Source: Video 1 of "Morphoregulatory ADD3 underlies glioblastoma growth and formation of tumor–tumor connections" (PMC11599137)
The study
The authors sort cultured human glioblastoma stem cells (Onda-11 line, grown on laminin in serum-free medium) into shape classes (nonpolar, flat polar, circular multipolar, elongated) and test what changing ADD3 levels does to cell shape and proliferation.

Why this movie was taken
It is a control, for comparison with ADD3-overexpressing cells. Cells were transfected with GFP plus an empty vector. GFP (green) fills the transfected cells and shows their shape; untransfected cells are not visible. The cells followed are of the circular multipolar class, defined as small, rounded cells with many short protrusions. Single panel. Imaging began 48 h after transfection on a point-scanning confocal (20X); z-stacks spanned 18-20 µm in 1 µm steps, and movies were made as maximum projections. Stated interval 30-40 min; 102 frames; printed clock (hh:mm:ss) runs from 00:00:00 to 61:43:20. Scale bar 50 µm.

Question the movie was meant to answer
How do the shape and protrusions of these control cells behave over time, in interphase and in relation to any cell division?

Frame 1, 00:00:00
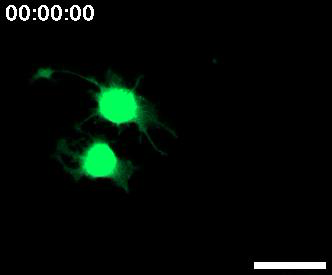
Two glioblastoma stem cells sit close together on laminin, each with a thick, rounded body and a thin, actively shaped periphery. In such cells, actin generally drives flat lamellae and fine filopodia outward, microtubules support longer processes, and integrins grip the laminin. Adducins such as ADD3 cap actin filaments and link them to the spectrin cortex beneath the membrane, so their level could influence which protrusions persist. These cells carry only GFP and empty vector, so they show the baseline behaviour at endogenous ADD3 levels: whether protrusions are stable or transient, and what becomes of them if a cell divides.

Both cells now look adherent and probably in interphase, because broad, thin sheets still spread from their bodies. Mitosis cannot be strictly excluded, since saturated GFP hides the nuclei. The upper cell, about 27 µm across its body, extends several fine processes in different directions. The longest reaches some 40 µm and ends in a swelling, perhaps a growth-cone-like adhesive tip. The lower cell has shorter, wider lamellae on opposite sides. Neither has one dominant axis, which fits the circular multipolar class, although the long process stretches the "short protrusions" definition. They may be sisters, but one frame cannot show lineage.

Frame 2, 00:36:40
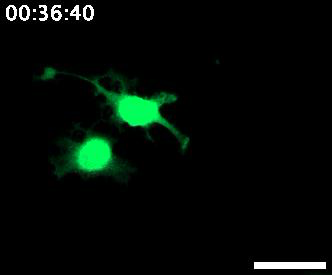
The upper cell is migrating. Its body has moved about 15 µm away from the swollen process tip in 37 minutes, while that tip has shifted only about 3 µm. The long process has therefore become a trailing tether, lengthened mostly by the body's departure, and its near-stationary end supports the earlier guess of an adhesive tip.

Ahead of the body, the broad lamella with two fine processes has given way to one thick process with a flared end, and a second blunt protrusion has formed beside it. Probably, actin-driven exploration found grip on laminin, one branch was reinforced by adhesion and microtubules, and actomyosin tension drew the body forward and stretched it. The cell has become more bipolar, though small side protrusions remain.

The lower cell moved only about 5 µm and became more evenly round, yet keeps wide, remodelled lamellae, so rounding alone is not evidence of mitosis. At endogenous ADD3, individual protrusions can evidently be replaced within one imaging interval.

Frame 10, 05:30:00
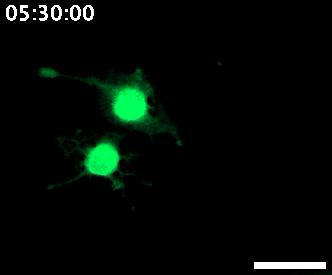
Both cells are remodelling their edges without going anywhere or dividing. The upper cell's earlier move now looks like a burst of displacement rather than sustained migration: its body shifts back and forth by several micrometres between two anchored ends. The swollen tip has stayed almost fixed throughout. The opposite process reached about 13 µm farther by 01:13, thinned to a strand by 02:26, then drew back by a similar distance in the last interval as a broad lamella spread there. Probably, opposing adhesions and actomyosin tension produce this tug-of-war.

The lower cell lost its wide lamellae between 01:13 and 02:26 and became the clearer circular multipolar cell, with many fine processes. A bulb-tipped one ended near the former lamella edge, so some may be retraction fibres. Most changed between frames, but one has persisted since 03:40, probably through stronger adhesion or microtubule support. Remaining round for three hours without dividing while reshaping its processes favours interphase. Endogenous ADD3 thus accompanies both transient and lasting protrusions.

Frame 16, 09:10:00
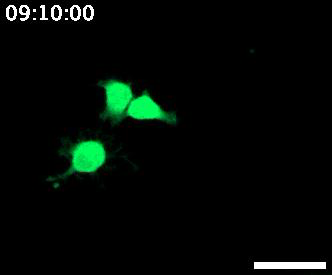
The upper cell has divided, and it cleared away its protrusions first. Both processes were still extended at 07:20. By 07:56 the swollen tip, fixed for hours, had retracted about 30 µm toward a nearly stationary body, and by 08:33 the cell was a smooth, nearly process-free ovoid. In other cells, mitotic Cdk1 signalling dismantles focal adhesions while RhoA-driven actomyosin stiffens the cortex; the same probably happened here. Anaphase and furrowing fell between frames.

By 09:10 two daughters touch and already spread lamellae outward, so adhesion resumed quickly; abscission cannot be judged. They lie roughly along the mother's former process axis, perhaps because adhesive remnants oriented the spindle.

The lower cell kept fine processes throughout, strengthening the case for interphase. Its "persistent" process was less stable than I suggested: its shaft faded while the tip remained, then a thicker process appeared there by 08:33. The body drifted about 9 µm that way.

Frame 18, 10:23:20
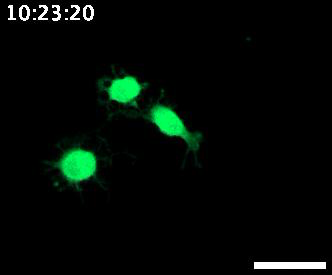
The two daughters are pulling apart and taking on different shapes. They still touched at 09:46, each spreading on its outer side. By 10:23 their centres had separated from about 24 to 37 µm, mostly because one daughter travelled about 14 µm outward behind a broad front that narrowed into a thick, flared process with fine filaments. Actin-driven protrusion, new laminin adhesions and actomyosin pulling probably carried it. A faint strand behind it passes below its sister; this may be a trailing process or retraction fibre, and a residual intercellular bridge cannot be excluded, so abscission remains unproven.

Its sister traded lamellae for short processes around a rounded body, resembling the circular multipolar class. Under control conditions, then, protrusions return within about an hour and sisters need not match, although these shapes may be temporary.

The lower cell lost its thick process by 09:46 but kept a fringe of fine ones as its body drifted. The old bulb stayed put, perhaps as an adhesive remnant.

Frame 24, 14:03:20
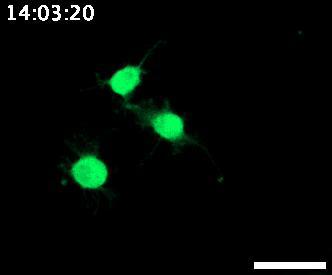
The daughters' separation has stalled, and both are settling into interphase-like remodelling with more unequal processes. Their centres were about 48 µm apart by 11:00, then stayed near 43-46 µm. The outward-moving daughter later drifted back some 8 µm, so its earlier travel was a burst. By 11:36 its flared leading process had thinned to a strand whose bulbous tip then barely moved for over two hours, recalling the mother's anchored tip; adhesion to laminin probably holds it against actomyosin pull.

Toward its sister, this daughter now spreads a broad lamella that replaced finer branches. Repeated reshaping there suggests renewed contact between processes, though a residual bridge remains possible.

The sister's multipolar shape was indeed temporary: from 11:36 one longer process dominated, faded, thickened by 13:26, then thinned again.

The older neighbour remains round with changing fine processes and has not divided. Its bulb has crept about 5 µm with the body, weakening my idea of a fixed adhesive remnant.

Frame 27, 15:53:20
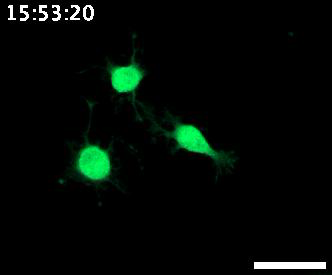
The outward-moving daughter has begun a second migration burst. Its body shifted only a few micrometres until 15:16, then moved about 19 µm by 15:53, taking the sisters' centres from about 46 to 62 µm apart. At 15:16 its thin, bulb-tipped strand was still extended; a thick neck ending in a filament-fringed fan now lies on that side. Probably, adhesion there let a growth-cone-like front expand, and actomyosin pulled the body after it.

Behind it, the broad lamella had already split into branched strands by 15:16, and these now trail toward a new process from the almost stationary sister. They overlap, but neither contact nor a residual bridge can be resolved.

The older, undivided neighbour put out a process of about 24 µm by 14:40, lost most of it by 15:16, and meanwhile extended another, now flared at its tip. The body drifted about 7 µm toward this second process while its old bulb stayed within about 2 µm, partly reviving the adhesive-remnant idea. Under control conditions, even a round multipolar cell briefly tries dominant processes.

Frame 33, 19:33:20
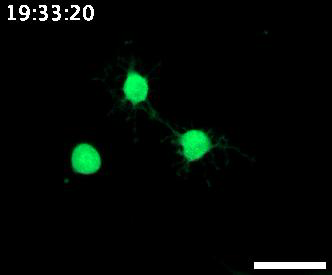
The older, undivided neighbour has withdrawn its protrusions and is probably entering mitosis. It still tried a dominant process of about 15-20 µm from 16:30. This thinned after 17:06, most of the fine fringe was gone by 18:56, and the cell is now smooth, compact and process-free. That repeats the state its companion reached just before dividing. Presumably adhesions are being dismantled while the cortex stiffens, but without visible chromosomes or a furrow, simple detachment remains possible. Absence of blebbing argues against apoptosis. The old bulb stays behind the bare cell, strengthening the adhesive-remnant idea.

The daughters behave as interphase cells. The outward-moving one's second burst stalled as its fan broke up by 16:30. Its body drifted back about 9 µm by 17:43, then moved outward by a similar distance at 18:56, ending near where the burst had left it, now round with branched fine processes. Probably, its outer adhesions kept enough grip to pull it back out. Its sister briefly favoured one thick process (17:06-18:20), then became multipolar; at 18:56 one of her long fine processes reached or overlapped the rounding neighbour, and it was gone one interval later. A thin strand links the daughters; because it ran between them from 16:30, was interrupted around 18:20 and then returned, renewed contact seems likelier than a residual bridge.

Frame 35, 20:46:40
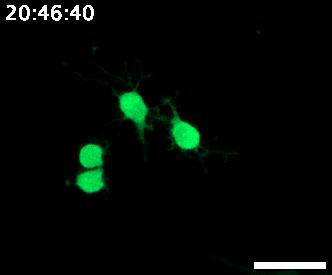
The older neighbour has divided, which settles my earlier doubt: its smooth rounding was mitotic, not detachment. By 20:10 the bare cell had been cleft into two nearly equal, process-free lobes about 11 µm apart between centres, presumably by an actomyosin ring. By 20:46 the daughters' centres were about 18 µm apart and their axis had turned roughly 25°. A narrow gap separates them, but they may still touch at one edge, so abscission is unproven. Fine protrusions are already returning, and one daughter tapers toward the old bulb, perhaps re-adhering near that remnant. Both divisions thus followed the same sequence: processes lost, smooth rounding, cleavage, rapid regrowth.

The older sister pair is drawing together, from about 57 to 43 µm, while each swaps processes. One sister's side process of about 20 µm, present at 20:10, has gone, replaced by a tapered one; the other has raised a flared-tip process. The strand linking them has given way to a looser filament network, which further favours transient contact over a residual bridge.

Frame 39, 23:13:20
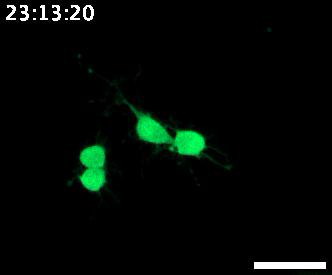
The older sisters have come back together, mainly because one migrated to the other. Their centres went from about 42 to 35 µm apart and back to 42 by 22:00, then closed to about 27 µm. At 22:00 the sister that had borne the tapered process still held two thin, parallel legs to the side. By 22:36 these were largely gone and a thick process reached its sister; by 23:13 its body had advanced and shortened that process, with a long strand trailing behind. Probably the leading process gained grip on laminin or the sister, and actomyosin pulled the body along it. Whether the cells adhere is unresolved. The other sister meanwhile replaced its flared process with outward ones.

The newer daughters stayed compact and touching, their centres about 16 µm apart. Their "rapid regrowth" was overstated: most early protrusions had gone by 21:23, and only fine ones have returned, one toward the old bulb. They spread far more slowly than the first pair, perhaps because of weaker adhesion; abscission remains unproven.

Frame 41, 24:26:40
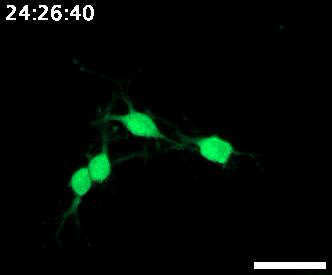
The older sisters have come apart again, so any grip they had on each other was brief. Their centres went from about 27 to 40 to 55 µm apart. This time the previously stationary sister did most of the moving, about 19 µm, behind a flared process that has since thinned. Its sibling drew back about 9 µm, its leading process stretched to a strand, and it thickened a new side process. Probably, outward adhesion and actomyosin pull exceeded the hold between them.

The newer daughters have switched from compact to process-bearing about four hours after cleavage. One sent out a flared process of about 27 µm by 23:50, now branched and longer. If the same cell still carries it, the touching pair has pivoted so that this daughter swung past its sister, perhaps towed by that process. The other daughter extends a process toward the older sister's new one; they overlap, but contact cannot be resolved. A second strand nearby has no clear owner. Abscission remains unproven.

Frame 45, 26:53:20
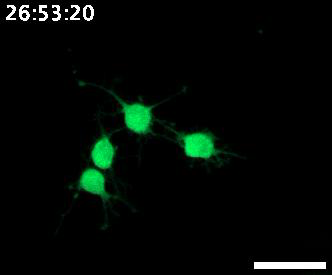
The older sisters are drawing back together, so their last separation was also temporary. The one that had moved outward returned about 9 µm by 25:03 and less afterward, bringing the centres from about 55 to 47 µm. Thin strands still span the gap, but a rebalancing of adhesive and contractile forces could explain the return without a firm cell-cell bond.

Its sibling barely moved yet changed from spindle-shaped to round and multipolar. Its long process thickened by 25:40, then thinned while the bulbous tip retreated about 12 µm. A second bulb-tipped process appeared, swung and lengthened to about 30 µm. Keeping such processes argues against mitotic rounding.

One newer daughter advanced about 10 µm toward this cell, mostly by 25:03, and a process now appears to link them; overlap remains possible. The other lost its branched process, leaving a faint strand, and grew a flared one on another side. The pair's centres are now about 21 µm apart, with abscission unresolved.

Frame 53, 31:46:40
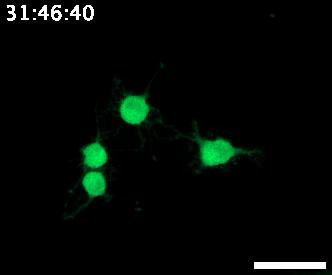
The older sisters are making another cycle of separation and return, so their spacing reflects a shifting balance of pulls rather than a lasting bond. Their centres went from about 46 to 63 µm apart by 29:20, as one moved outward behind a thick leading process. The other lost its long process, leaving bulb-like spots behind, and by 29:20 had raised a thick process toward its sister. Both bodies had closed to about 47 µm by 29:56, then parted to 64 µm. Actomyosin probably pulls each body toward whichever adhesion currently dominates. One is now bipolar; the other is round with thinned processes, perhaps retracting before mitosis, but similar rounding has reversed before.

The newer daughters parted from about 19 to 25 µm, one behind a thick process, then returned by 29:56 and rounded up. The other's process had reached about 40 µm, but withdrew, leaving isolated remnants, and a new one of about 22 µm now extends elsewhere. Their return permits a residual tether, but reattachment is equally possible.

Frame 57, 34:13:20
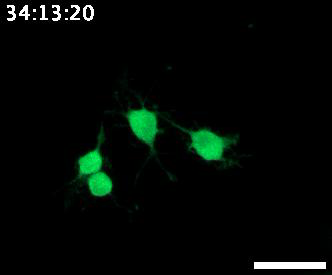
The rounded older sister is repolarising rather than entering mitosis, so my premitotic suggestion now looks unlikely. By 32:23 it had raised a thick process away from its relatives and shifted about 8 µm along it. That process thinned to a strand by 33:36 as another thickened on the opposite side; by 34:13 the body had advanced about 12 µm that way, and the new process had forked into fine branches. Probably, the first front lost actin support or grip, while the second anchored and actomyosin drew the body after it.

Its bipolar sister became rounder and multipolar, moving about 8 µm inward. Its inward process thickened by 33:00, then thinned, and now overlaps its sister. Their centres stayed near 64 µm until 33:00, then closed to 46 µm, mostly after 33:36.

The newer daughters drew from about 20 to 17 µm apart as their axis turned. One swapped a thick process for a tapered one with a swelling; the other lost its main process and rounded, though fine strands nearby leave mitosis uncertain.

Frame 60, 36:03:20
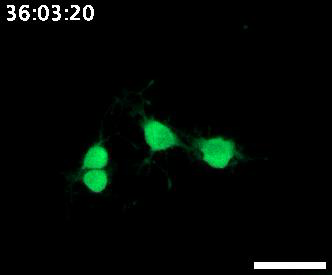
The older sisters are in another approach-and-recoil cycle, and the central one has changed direction. Its body moved about 9 µm by 34:50, mostly toward its sister rather than along the forked front I described, bringing their centres from about 47 to 37 µm apart as it tapered into a new process reaching alongside her. By 35:26 the outer sister had shifted about 10 µm away, restoring 44 µm, and both bodies then slowed. Thin sheets and processes now overlap between them, so traction on laminin or on each other could explain the pull; a stable junction is not shown.

The central cell's fork became one process, then faded to a short stub with a swollen remnant farther out, while branched processes persist opposite. Probably, the fork lost actin support while its tip stayed adherent.

The newer daughters kept about 16-18 µm spacing as their axis turned roughly 25°. One extended a bulb-tipped process to about 29 µm by 34:50, then largely withdrew it. Both are compact, but residual fine strands leave mitotic entry unproven.

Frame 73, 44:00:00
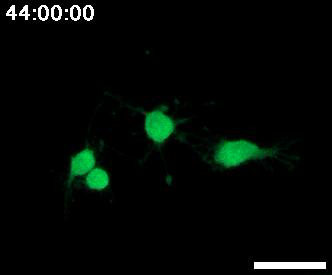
The cells keep exploring without dividing, and at least the older sisters are in interphase. The outer sister stayed within about 37-52 µm of the central cell until 42:46, then shifted about 14 µm outward by 44:00, opening the gap to roughly 57 µm. Its teardrop body now tapers into a thick process ending in fine branches, so actomyosin probably pulled it toward newly adherent fingers.

The central cell ends only about 6 µm from where it began, but not by staying still. At 39:43 it lurched about 14 µm toward its sister's side, drawn out into a tapered process, and sprang back by 40:20; at 40:57 it moved about 9 µm the other way with two short thick processes, then returned. Each lurch reversed within one interval, as expected if a front gripped briefly while older adhesions kept pulling. It was classically multipolar at 41:33, then raised one thick process by 42:46, swapped it for another on the opposite side by 43:23, and let that thin by 44:00. Its swollen tip stayed within a few micrometres for eight hours and the shaft repeatedly reappears, so my "remnant" was probably still a tethered process; regrowth remains possible.

The newer daughters stayed compact, about 14-16 µm apart, until 42:46, although one briefly sent out a process of about 40 µm at 37:53. Their axis then turned about 50°, mainly as one moved roughly 9 µm and extended a 30 µm process. The other is round with few fine processes, but no furrow shows mitosis.

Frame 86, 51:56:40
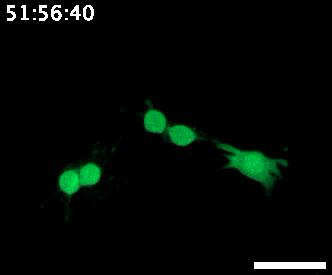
The central older sister has divided, about 42 hours after its own birth, repeating the sequence seen twice before. It kept swapping dominant processes until 49:30, when a rounded body still held long ones. By 50:07 it was smooth and had lost all but one thin strand, and by 50:43 it was bare. At 51:20 it was cleft into two smooth lobes about 15 µm apart, joined by a narrow waist, so the cytokinetic furrow was caught nearly closed. By 51:56 the daughters lay about 21 µm apart, already regrowing fine processes, with a little GFP still between them, so abscission is unlikely to be complete. The late rounding probably reflects mitotic adhesion disassembly and cortical stiffening. The long-lived swollen tip vanished with the other processes, supporting a tethered process over a detached remnant.

Its undivided sister shifted about 12 µm after 50:43 and spread several broad, thick processes. One points toward the nearest daughter's tapered strand, although contact is unproven. Renewed actin-driven protrusion and adhesion probably produced this shape, so for now the sisters differ in both form and cell-cycle stage.

The other pair turned about 65° overall, mostly between 47:40 and 49:30, yet stayed 13-17 µm apart. Neither divided; their compactness has not led to mitosis.

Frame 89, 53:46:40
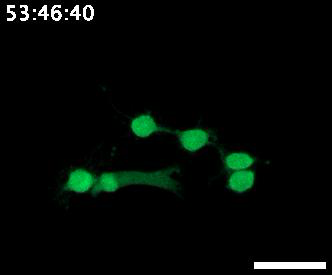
The outer older sister has divided about two and a half hours after her twin, both roughly 42-44.5 hours after birth. She went straight from broad spreading to mitosis. By 52:33 her thick processes were gone and she was smooth and round; by 53:10 she had lengthened to about 25 µm with a slight waist, probably anaphase with early furrowing; by 53:46 two lobes lay about 14 µm apart. Adhesion disassembly and cortical stiffening can evidently override vigorous protrusion within one interval. Abscission is unproven.

The central cell's daughters parted from about 21 to 36 µm. A strand joins them in every frame since cleavage, thick beside one daughter at 52:33 and drawn out thinner as they separated. That continuity suits a stretched residual bridge, although a process growing along the same line could look alike. One daughter also grew a fine outward process.

In the compact pair, one cell has polarised abruptly. Its process reached about 43 µm by 53:10, then broadened and forked as the body shrank and moved about 15 µm toward it. Cytoplasm has probably flowed into this actin-driven front, and traction on laminin pulls the body forward.

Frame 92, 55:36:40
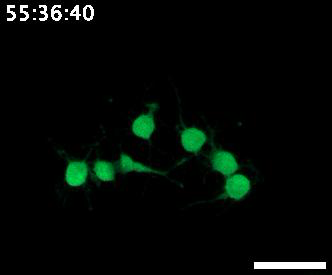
The forward surge in the compact pair has failed. The polarised cell kept its broad, forked front through 54:23, and its body followed about 6 µm farther; then the front narrowed by 55:00 and the body drew back, about 10 µm by 55:36. The front is now a small wedge about 19 µm from the round body, tapering into a forked strand. Traction therefore hauled the body only briefly. Probably, actin support collapsed while the tips stayed adherent, and contraction gathered cytoplasm into the wedge. Only faint GFP joins wedge and body, so the wedge may be a tethered swelling, a fragment pinching off or a separate cell. Without prior smooth rounding, ordinary division looks unlikely. The sister now radiates fine processes.

The central cell's daughters stayed about 36 µm apart. The strand that had joined them since cleavage still spanned the gap at 54:23 and was gone by 55:00, as each raised a new outward process. A late-breaking intercellular bridge, about three to four hours after cleavage, would fit, and so would withdrawal of a process between them; without a midbody marker, abscission cannot be claimed.

The newest daughters separated from about 14 to 18 µm and regrew processes, one about 28 µm long, within two hours. Abscission remains unproven.

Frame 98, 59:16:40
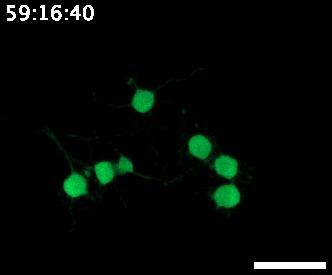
The cells are exploring and moving without dividing, which fits their recent or incomplete cycles: the compact pair is about 39 hours old, against 42-44.5 hours between divisions in the older sisters.

The compact pair's process-bearing cell has kept its wedge for nearly four hours, drawing it in from about 19 to 15 µm from the body. Dim GFP still fills the gap, while the wedge shrank and the body filled out. A tethered swelling draining back is now likelier than a fragment or separate cell, although cytoplasmic continuity is unproven. The compact sister surged about 20 µm behind a thick process by 57:26, then recoiled about 10 µm as it thinned. Her opposite process tip stayed nearly fixed, so that adhesion probably anchored the contractile pull-back.

The central cell's upper daughter moved about 15 µm after 57:26, advancing between two diverging processes, and is now about 50 µm from her sister. That sister and the newest daughters lost their long processes and became round with fine fringes. Soon after birth, this suggests interphase remodelling rather than mitosis.

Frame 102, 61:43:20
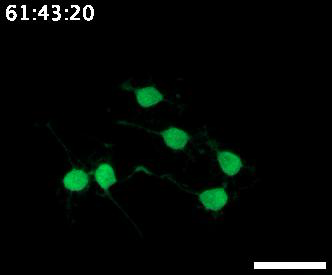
The central cell's round daughter has repolarised, confirming interphase. A bulb-tipped process appeared by 60:30; its tip advanced about 27 µm by 61:06, and the body followed about 11 µm, bringing the sisters to 34 µm apart. Probably actin and microtubules extended the process, then adhesion and actomyosin drew the body along. Her sister lost her long process, then replaced one short protrusion with another on the opposite side.

The compact pair's wedge is now better explained as a swelling within a living process: by 60:30 a continuous shaft joined it to the body, and it thinned while shifting outward about 11 µm, so simple backward draining was incomplete. A basal sheet on the same body became a 40 µm process. The wedge's strand now meets or overlaps one newest daughter, which shifted about 5 µm toward it.

No cell divided, the compact pair included at about 41 hours. Across this control movie, interphase protrusions turn over continually, and all four divisions followed their withdrawal and smooth rounding.

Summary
These glioblastoma stem cells, carrying GFP and endogenous ADD3, alternate long interphases of restless protrusion with brief, smooth, rounded divisions. Two founders became six cells through four divisions, with cleavage first seen at about 09:10, 20:10, 51:20 and 53:46. In interphase, lamellae, fine fringes and longer processes were often replaced within one interval (about 37 min), while some swollen tips stayed nearly fixed for hours. Actin and microtubules probably build these protrusions and integrins hold them to laminin. Actomyosin then pulls the body toward whichever grip dominates, which would explain bursts such as 15:16-15:53, lurches that reversed within one interval (39:43-41:33), and the first sisters' repeated approaches and recoils (22:00-44:00). Before dividing, each cell withdrew its processes, presumably as mitotic signalling dismantled adhesions and stiffened the cortex. Regrowth took under an hour to about four hours. The first daughters redivided after roughly 42-44.5 hours; the second pair, at about 41 hours, had not divided by the end.

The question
Partly to clearly answered. In interphase, protrusions turn over continually, but the body keeps returning to a compact, rounded form. The undivided founder stayed nearly round (median aspect ratio 1.1), and its companion's daughters had medians of 1.2 and 1.3, exceeding 1.5 in about 9% and 25% of measured frames. Spindle-like (24:26), teardrop (44:00) and single-process forms were excursions that reversed. Division is tied to protrusion loss in all four cases: smooth cells with few or no processes at 08:33, 19:33, 50:07-50:43 and 52:33, then paired daughters or lobes at 09:10, 20:10, 51:20 and 53:46. Processes later return, and sisters often differ in shape. Rounding alone does not predict division; losing the fine fringe as well is the better sign. Chromosomes are unlabelled and the interval hides much of furrowing. Abscission is unresolved, though a strand joined the central cell's daughters from cleavage until 54:23 and had broken by 55:00. In the study's companion movie, one ADD3-overexpressing cell instead became persistently elongated from about 37 hours (aspect ratio above 2); so few cells cannot establish ADD3's role.

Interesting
1. The first sisters divided about two and a half hours apart despite different shapes and movements, whereas the two founders divided about 11 hours apart. Sister cycle lengths are similar in many cell types, possibly through inherited regulators (PMC7018508), so cycle length here may come from the mother rather than current shape. Low confidence: one completed sister pair. Test with FUCCI reporters and lineage tracking across many families.

2. Swollen process tips stayed nearly still while bodies moved, and one bulb persisted beside a bare mitotic cell (19:33) before a daughter tapered toward it. Such sites could be adhesions that guide re-spreading. Fairly confident of the anchoring, low for guidance. Test by imaging paxillin or integrin with a membrane marker, then ablating bulbs before mitosis or patterning laminin.

3. One daughter pair roamed up to about 66 µm apart, while the other mostly stayed within 12-25 µm for some 41 hours, reaching about 29 µm once. Delayed abscission, cell adhesion or weak motility could explain this. Moderate confidence in the difference, low in the cause. Test with midbody and cadherin markers, and photobleaching to check for shared cytoplasm.

